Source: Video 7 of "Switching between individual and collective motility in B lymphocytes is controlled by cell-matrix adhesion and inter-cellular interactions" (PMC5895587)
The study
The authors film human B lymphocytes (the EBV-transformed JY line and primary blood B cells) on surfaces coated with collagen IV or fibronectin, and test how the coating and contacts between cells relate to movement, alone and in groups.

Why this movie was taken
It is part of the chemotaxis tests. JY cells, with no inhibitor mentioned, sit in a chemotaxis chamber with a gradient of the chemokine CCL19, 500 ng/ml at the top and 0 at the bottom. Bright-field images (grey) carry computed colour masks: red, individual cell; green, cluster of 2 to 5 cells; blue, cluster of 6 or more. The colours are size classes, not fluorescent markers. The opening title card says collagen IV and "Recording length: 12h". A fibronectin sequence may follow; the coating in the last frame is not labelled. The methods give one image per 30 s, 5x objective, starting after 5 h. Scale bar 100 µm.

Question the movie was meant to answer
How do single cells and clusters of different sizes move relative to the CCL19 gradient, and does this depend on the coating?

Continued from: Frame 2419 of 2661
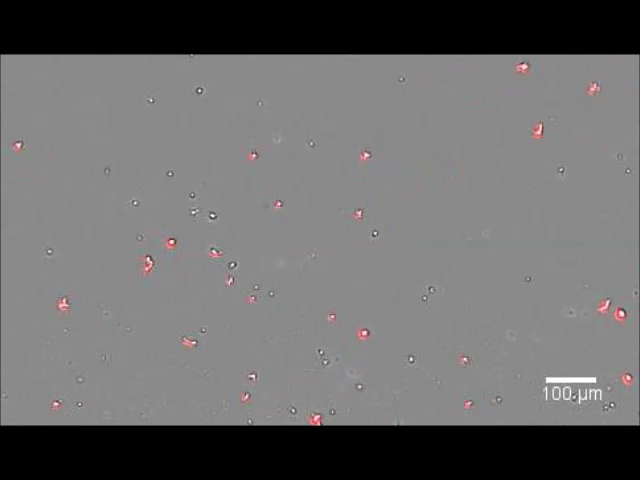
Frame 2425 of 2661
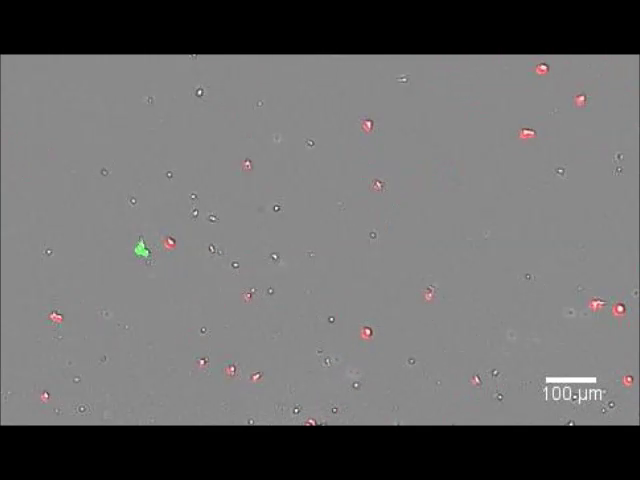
Primary B cells on fibronectin keep a patchy up-gradient bias, strongest here in mid-gradient. Two neighbouring right-centre singles each climb about 60-65 µm, whereas the three right-hand cells near the high-CCL19 edge shift only 25-40 µm, sideways or slightly down-gradient. That supports my guess that CCR7-driven crawling continues there with weaker directional information. Nearby stationary bodies again oppose flow. The highest far-left single is gone, probably out of the field, while the far-left climber below it remains and slips about 25 µm back down-gradient.

The left-hand pair, last scored as one cell, becomes a lobed group of 2 to 5 centred about 30 µm higher. Its outline suggests members protruding in different directions while still adhering; no newcomer is seen joining. This is modest evidence that a group can ascend. Lower on the left, an elongated body vanishes from its place, and three singles now stand where there were two, so it probably rounded up and moved down-gradient, though splitting is possible.

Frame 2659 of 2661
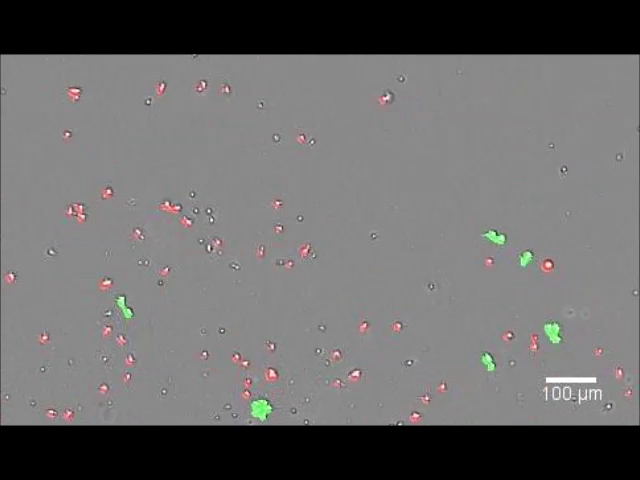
A pair of primary B cells on fibronectin climbs the CCL19 gradient as a unit. The left-hand pair passes the spread single beside it, then rises about 250 µm in roughly 2.6 h, if the 12 h recording plays evenly, its two bodies joined at times by a thin bridge. It then lingers near the high-CCL19 edge, still paired for hours, before drifting to the left flank. Its mask flips between single and group throughout, so scoring hides most of this ascent. Adhesion, perhaps LFA-1/ICAM-1, can thus outlast the pull of two crawling members, which probably share a CCR7-biased heading. Membership could have changed once, where the pair brushed the single.

Meanwhile cells keep entering: scored singles more than double, to about 50, mostly in the low- and mid-CCL19 parts, and groups of 2 to 5 rise from one to six. Groups of 6 or more are scored only briefly, near the low side, where a compact group persists without climbing. Static small bodies oppose bulk flow.

The upper third gains few singles, so high CCL19 does not trap them. Collagen IV ended with more singles and groups; lower density here could explain most of the shortfall.

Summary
Human B cells crawl individually or as adherent groups. Known biology suggests that CCR7 senses CCL19, integrins provide traction, and LFA-1/ICAM-1 helps hold cells together; none was imaged. If each 12 h recording plays evenly, one file frame is about 2.4 min; the close-up path fields carry no time base.

JY cells on collagen IV (frames 211-523) filled the field from the low-CCL19 side while groups of 6 or more rose from about eight to nearly sixty. In the close-up field (529-817) a climbing large group fused with another, and the joined body reached the high-CCL19 edge. On fibronectin (1033-1345), mostly solitary JY cells also filled the field and clustered; two small groups then climbed 105-120 µm, one merging with another group and splitting again (1351-1639).

Primary B cells on collagen IV (1861-2149) roughly doubled their singles and formed about twenty small and four large groups. On fibronectin (2365-2659) they entered more sparsely. Singles climbed, strayed and reversed; one pair climbed about 250 µm together, and six small groups were scored at the end.

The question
The movie answers this partly. Singles drift toward CCL19 on either coating, but loosely: on average 3-4 µm per 12 min in JY cells and 2-3 µm in primary cells. JY groups climb too. Groups of 6 or more showed the largest average drift (about 6 µm per 12 min on collagen IV, 9 µm on fibronectin), so they climb at least as well as singles. A firm ranking is not possible, because wrong links in crowds understate the bias of singles, and well-separated singles on fibronectin came close to the groups. Primary small groups drifted weakly on collagen IV and not measurably on fibronectin, although one pair there clearly ascended (2425-2659).

Both coatings permit entry, ascent and clustering in both cell types. Coating dependence remains unresolved because cell density differs. No gradient-free recording is shown here, so spreading down a cell-density gradient may contribute. In the companion inhibitor movie on collagen IV, Y27-treated JY cells (probably a ROCK inhibitor) still filled the field and clustered, whereas the CK869-treated field (an Arp2/3 inhibitor) stayed far sparser. That would fit crawling driven by branched actin, but the CK869 field also began sparser.

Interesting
1. Primary cells near high CCL19 on fibronectin kept moving but went sideways or descended (2407-2425). Receptor desensitisation, or a shallow or decayed gradient, could remove direction while sparing motility; human T cells likewise respond to CCL19 gradients mainly by moving more, not by heading up them (PMC8033042). Confidence is low: few cells were followed, and averages over the recording do not separate this zone from the rest. Test with a fluorescent tracer for the gradient, uniform CCL19 and CCR7 internalisation imaging.

2. Contacts ranged from brief to durable: one primary pair separated as one member climbed (2383-2395), a border group lost a member but persisted (2401-2425), and another pair stayed together for hours while climbing (2425-2659). Whether members share a heading may decide whether adhesion survives traction. The contacts are fairly certain, the mechanism is not. Test with LFA-1 or ICAM-1 blockade, traction imaging and single-cell labels.

3. Larger groups appeared mostly where cells were crowded, in both cell types (1033-1345, 1861-2149). Encounter rate may set group size more than coating does, and fusions were seen directly (529-817, 1351-1639, 1861-2149). Confidence is moderate, since arriving preformed groups and mask thresholds also contribute. Test by seeding matched densities on both coatings, with and without CCL19, using nuclear labels to count members.

